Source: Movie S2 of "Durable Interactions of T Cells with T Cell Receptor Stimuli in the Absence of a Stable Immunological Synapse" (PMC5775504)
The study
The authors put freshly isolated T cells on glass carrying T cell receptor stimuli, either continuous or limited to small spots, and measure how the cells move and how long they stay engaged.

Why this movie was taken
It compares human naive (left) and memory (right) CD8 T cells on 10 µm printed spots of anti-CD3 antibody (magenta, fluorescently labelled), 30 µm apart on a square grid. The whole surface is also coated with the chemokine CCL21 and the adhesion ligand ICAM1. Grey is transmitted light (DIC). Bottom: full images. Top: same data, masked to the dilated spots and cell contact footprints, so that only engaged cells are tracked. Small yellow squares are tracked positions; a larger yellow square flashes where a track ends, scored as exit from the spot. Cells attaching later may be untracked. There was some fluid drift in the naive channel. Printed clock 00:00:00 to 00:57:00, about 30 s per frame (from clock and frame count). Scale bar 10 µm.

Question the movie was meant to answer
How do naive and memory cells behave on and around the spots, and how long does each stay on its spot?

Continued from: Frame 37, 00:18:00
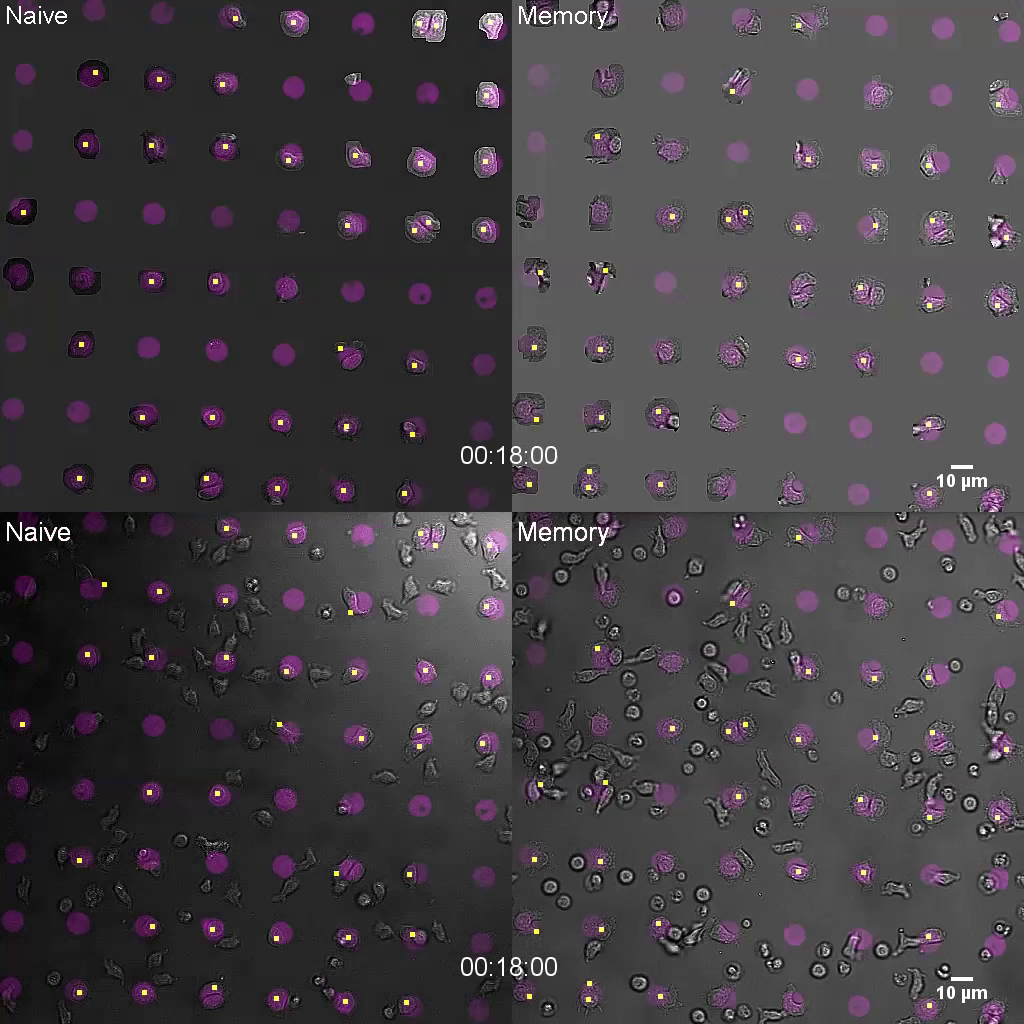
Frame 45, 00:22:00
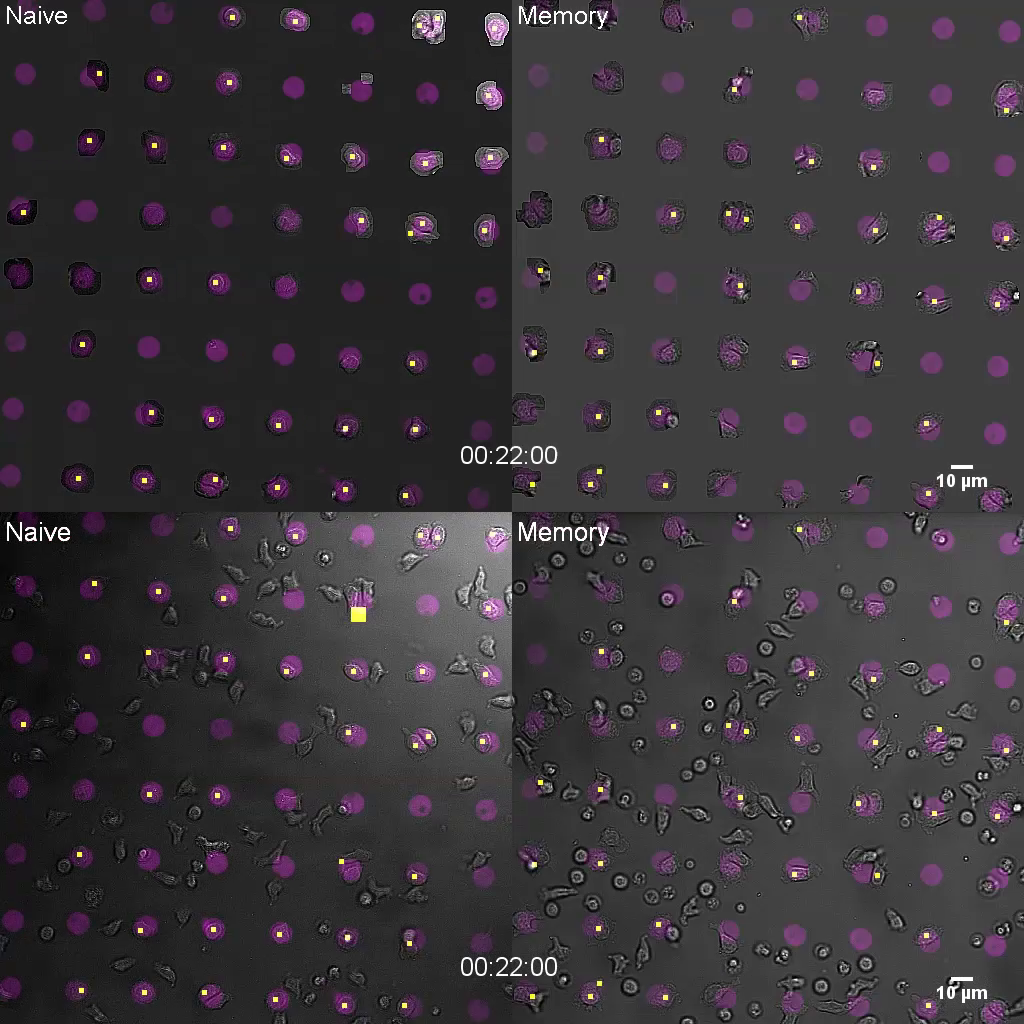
Rim attachment keeps resolving into exit, mostly among memory cells, while most naive contacts hold. The naive cell that had slid past the rim of its shared spot is flagged at 18:30 and its partner stays spread on the antibody, so the leaver probably lost TCR contact through its own polarity or competition for space. The full view still tracks that spot, and it flags another naive exit at 22:00 where the masked view had already lost its track, so naive exit times remain uncertain.

Two memory tracks end at 20:00 and 20:30. One cell, already at the rim, clears its spot completely; the other leaves anti-CD3 that a second cell still covers. A centred memory cell slides to one edge but stays tracked, and an untracked one retreats from broad spreading to a sliver.

Capture continues in both populations. A memory cell spreads on an open spot and stays, and naive cells spread on two open spots, including one where a track had ended, so that antibody can still arrest cells.

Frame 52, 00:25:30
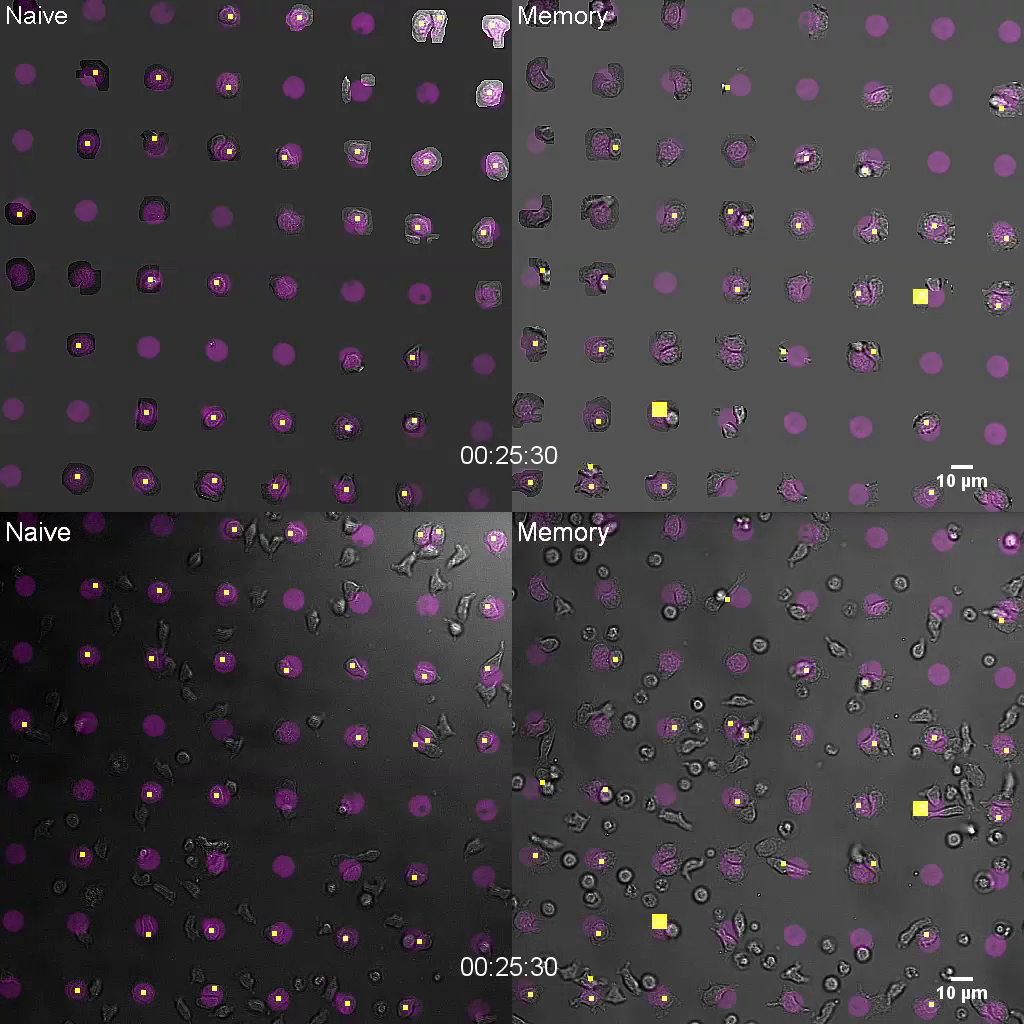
Memory cells are still losing tracked TCR contact faster than naive cells, although some memory cells restore theirs. Three memory exits are flagged, one at 23:30 and two at 25:30. The 23:30 cell leaves a partner behind. One of the 25:30 cells had already slid to the edge of its spot and leaves much of it open. The other track had stayed near the centre of a broad contact, and a spread cell still covers that antibody, so its end is not a visible departure. Two more memory cells now hang far off their spots but remain tracked, probably through narrow residual TCR and LFA-1 contacts. Others settle back over the antibody into broad contacts, so peripheral kinapse-like attachment remains reversible. Untracked memory cells spread on two largely open spots, showing continued capture.

Most naive contacts barely move, but retention fails occasionally: the masked view flags one member of a pair as exiting at 23:30, after it had moved past the rim, while its partner stays. The full view still shows both. Its own 23:30 flag repeats the exit the masked view showed at 18:30, so the full naive view lags by about 5 minutes and its flags should not be counted as separate exits.

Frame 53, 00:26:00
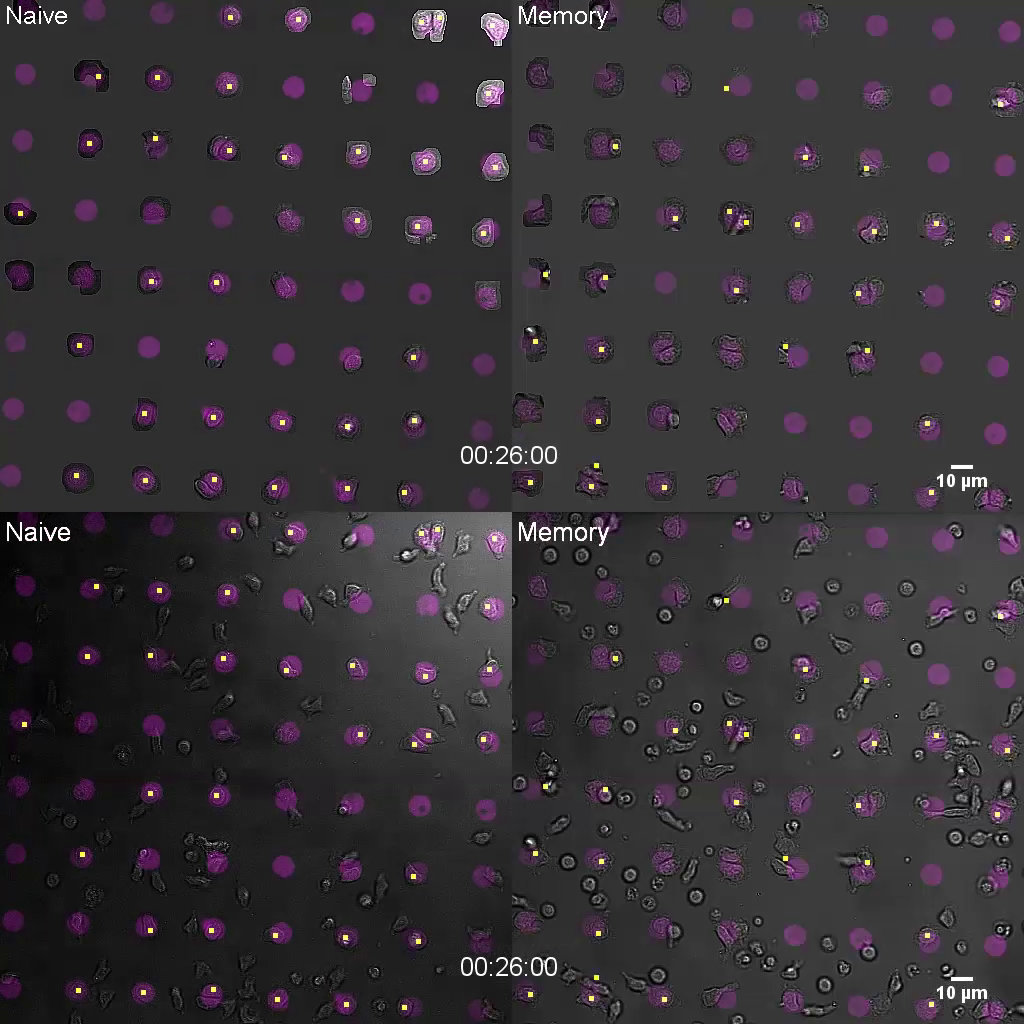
Memory cells keep trading receptor contact for movement, but the anti-CD3 they leave can still hold others. No new exit is flagged in either population. Of the two memory spots flagged at 25:30, one is now almost empty, with only a sliver of cell at its edge, as expected for a real detachment. The other is still covered by a spread cell with a compact one beside it: that track ended, but the spot was not cleared, and the spread cell may even be the one that was tracked.

An untracked memory cell that had lain along one side of its spot spreads across most of the antibody within this half minute, probably because actin protrusion turned back over the stimulus and renewed TCR contact. Two memory cells remain tracked outside their largely uncovered spots, probably close to detaching.

Tracked naive cells barely shift. One untracked naive cell reaches the edge of an open spot, too recently to tell capture from passing.

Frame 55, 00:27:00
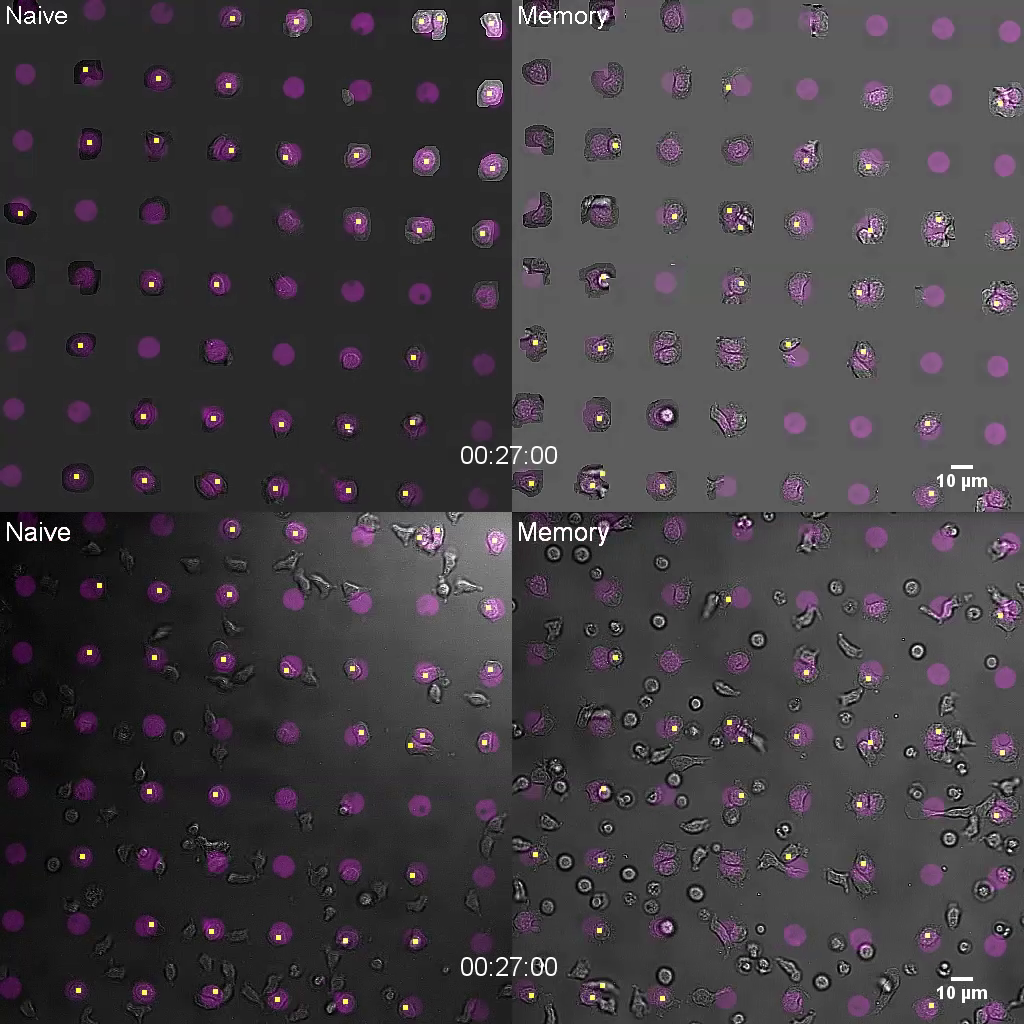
Naive cells are still being captured by anti-CD3, while memory cells keep shifting at spot edges. In the masked view, the untracked naive cell at an open spot's edge at 26:00 spreads over the antibody by 26:30 and is still there at 27:00, so that approach now looks like capture; a second one centres on its spot too. TCR engagement is probably overriding CCL21-driven crawling. Most tracked naive cells barely move, but one track crosses its spot by more than half a spot width without exiting, so a naive cell can be mobile yet engaged.

A memory exit is flagged at 26:30, again from a cell already at the rim. Of the two cells outside their uncovered spots, neither has left: one, now compact, has edged back over the antibody, weakening the earlier suggestion of imminent detachment. An untracked memory spot now bears a bright, round cell near its centre, either a retracted contact or a second cell settling on top.

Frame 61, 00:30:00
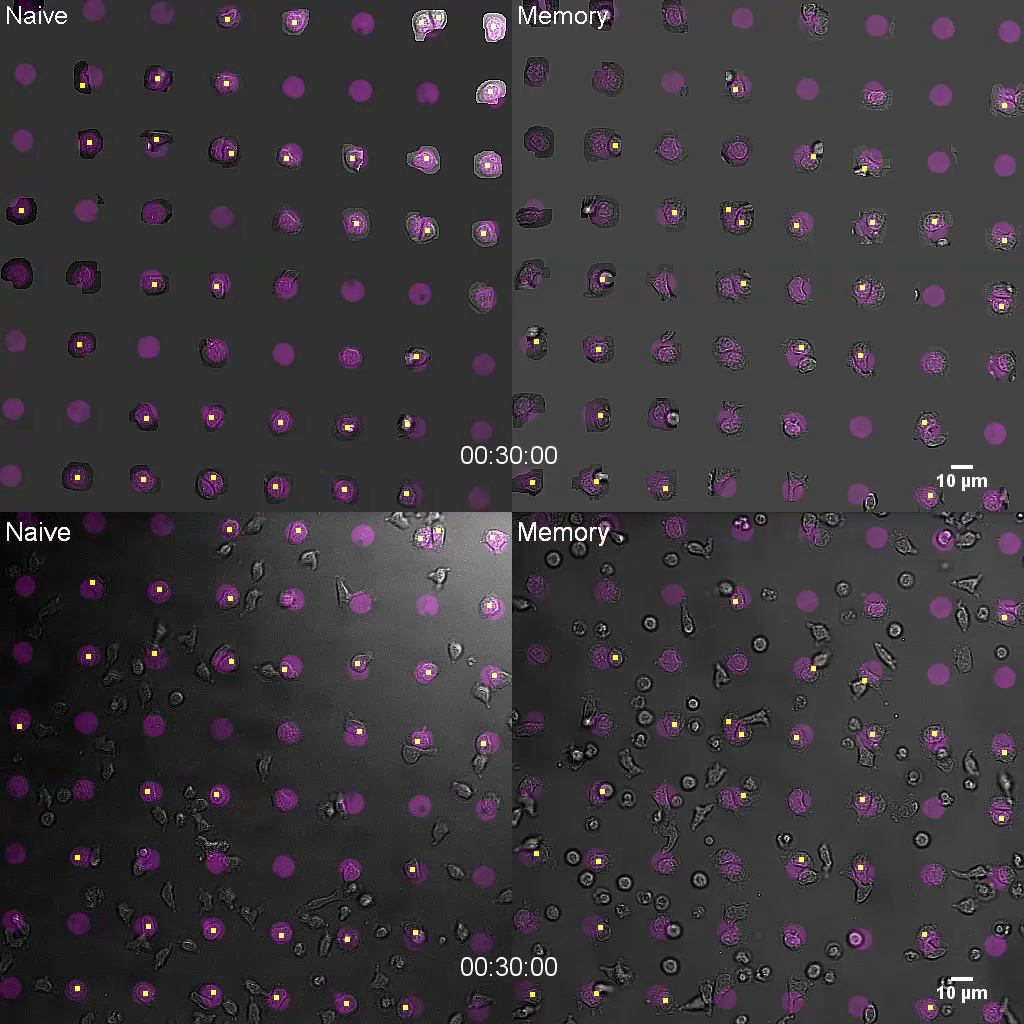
Anti-CD3 is still arresting new memory cells even as others leave. Four largely open memory spots are occupied: cells first touch a rim, then flatten over much of the antibody within about 1–2 minutes, probably as TCR signalling and LFA-1 adhesion redirect actin from crawling to spreading. Meanwhile one member of a memory pair is flagged as leaving at 29:00 while its partner stays, and an untracked memory cell vacates its spot.

Both memory cells that sat outside uncovered spots at 26:00 now hold more of their antibody, so the earlier expectation of detachment was wrong. Two other tracked cells have slid to rims. The bright, round memory cell moves aside, exposing a spread cell beneath; it was probably a second cell rather than a retracted contact.

Most naive contacts hold, though two become narrow and off-centre. The only naive exit flag, at 28:30, appears in the full view for the pair member the masked view lost by 25:30, strengthening the evidence for lag rather than a new departure.

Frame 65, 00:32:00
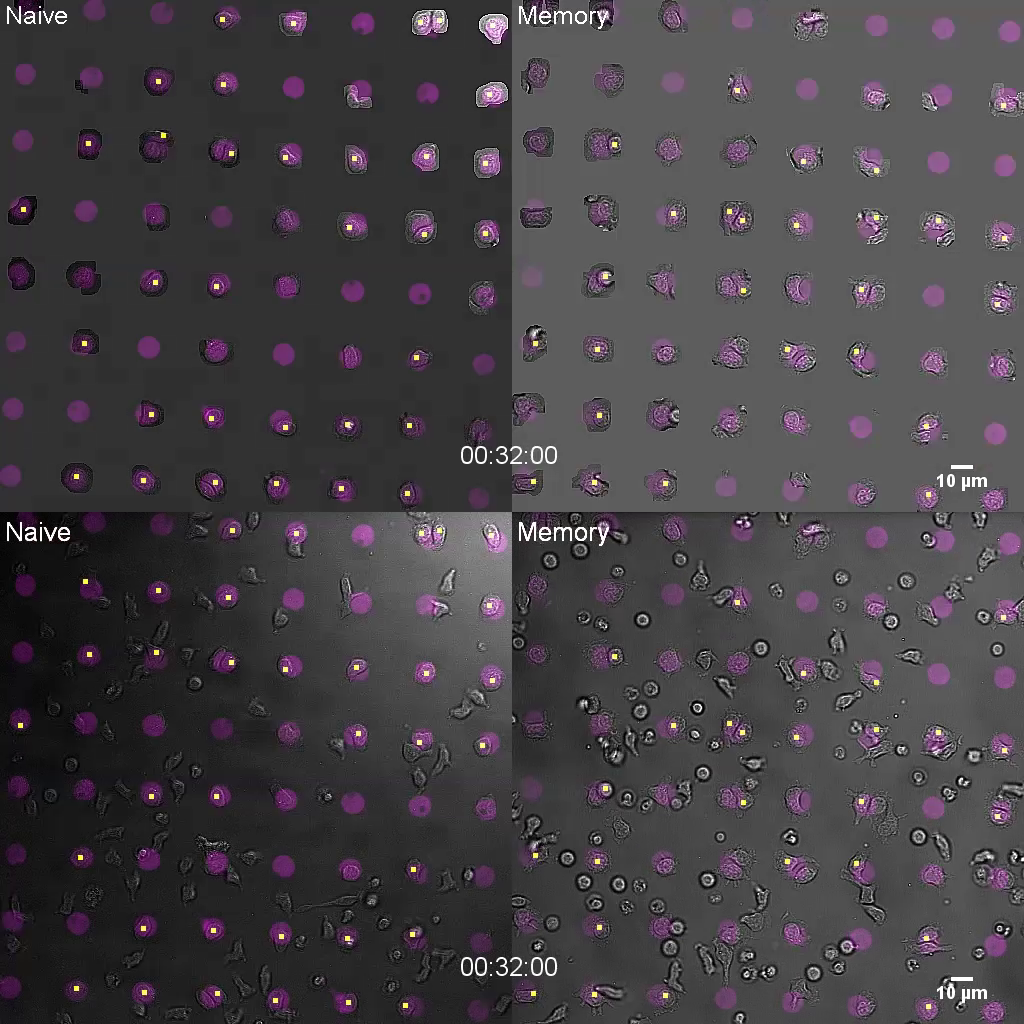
TCR contact is failing at the rim in one naive cell, while tracked memory cells rearrange without leaving. The naive exit, flagged at 31:00 in the masked view, is one of the two cells already narrow and off-centre at 30:00. Its anti-CD3 is left almost bare, while the full view still tracks it, as expected from the lag. The other off-centre naive cell remains at the rim as a spread cell covers its antibody. Conversely, a bright, rim-attached naive cell moves inward and broadens, so naive contacts can also recover.

One tracked memory cell swings along its spot's lower rim, leaving most of the antibody open, while another moves inward from the opposite edge. Probably actin protrusion is reorienting while residual TCR and LFA-1 contact persists. Tracks miss some turnover: untracked memory cells clear two spots, and another moves from a rim to cover its spot within about a minute. Dwell times based only on tracked cells therefore omit later arrivals.

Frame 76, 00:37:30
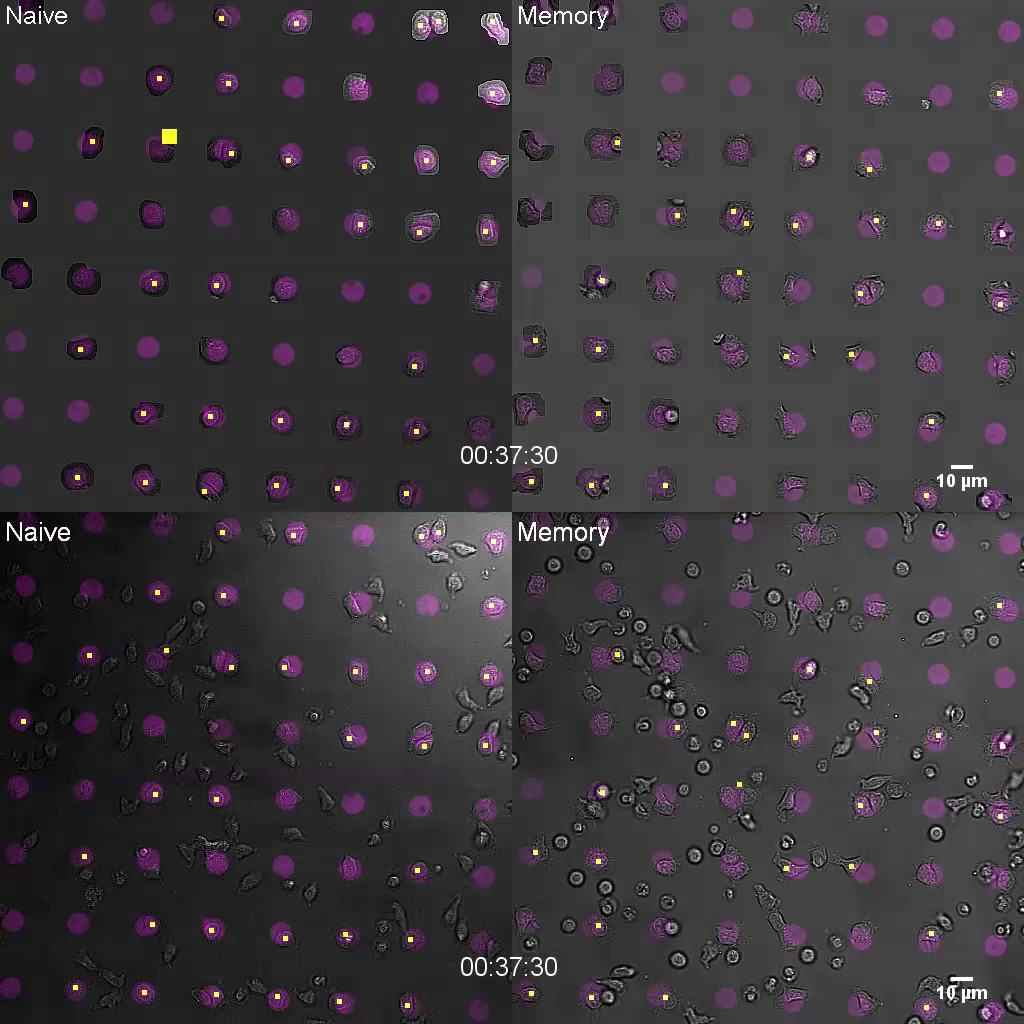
Rim contacts give way once in each population, so the two lose tracked cells equally over this interval, although memory contacts remain less settled. One memory cell works its way off the edge of its spot over about three minutes and is flagged at 35:30, leaving bare anti-CD3. The naive exit at 37:30 is the off-centre cell noted at 32:00; it held the rim for several minutes while a second cell spread over the antibody, so competition for receptor contact may have contributed. The full view still tracks it, as expected from the lag.

Other displaced cells show that the outcome stays open. One memory cell thins to a narrow contact beside its mostly uncovered spot yet remains tracked, while another broadens back over the antibody. A rim-attached naive cell likewise recentres, and most naive contacts barely move. New cells also spread on a previously open memory spot and a mostly open naive spot, probably because TCR signalling and LFA-1 adhesion still override CCL21-driven crawling.

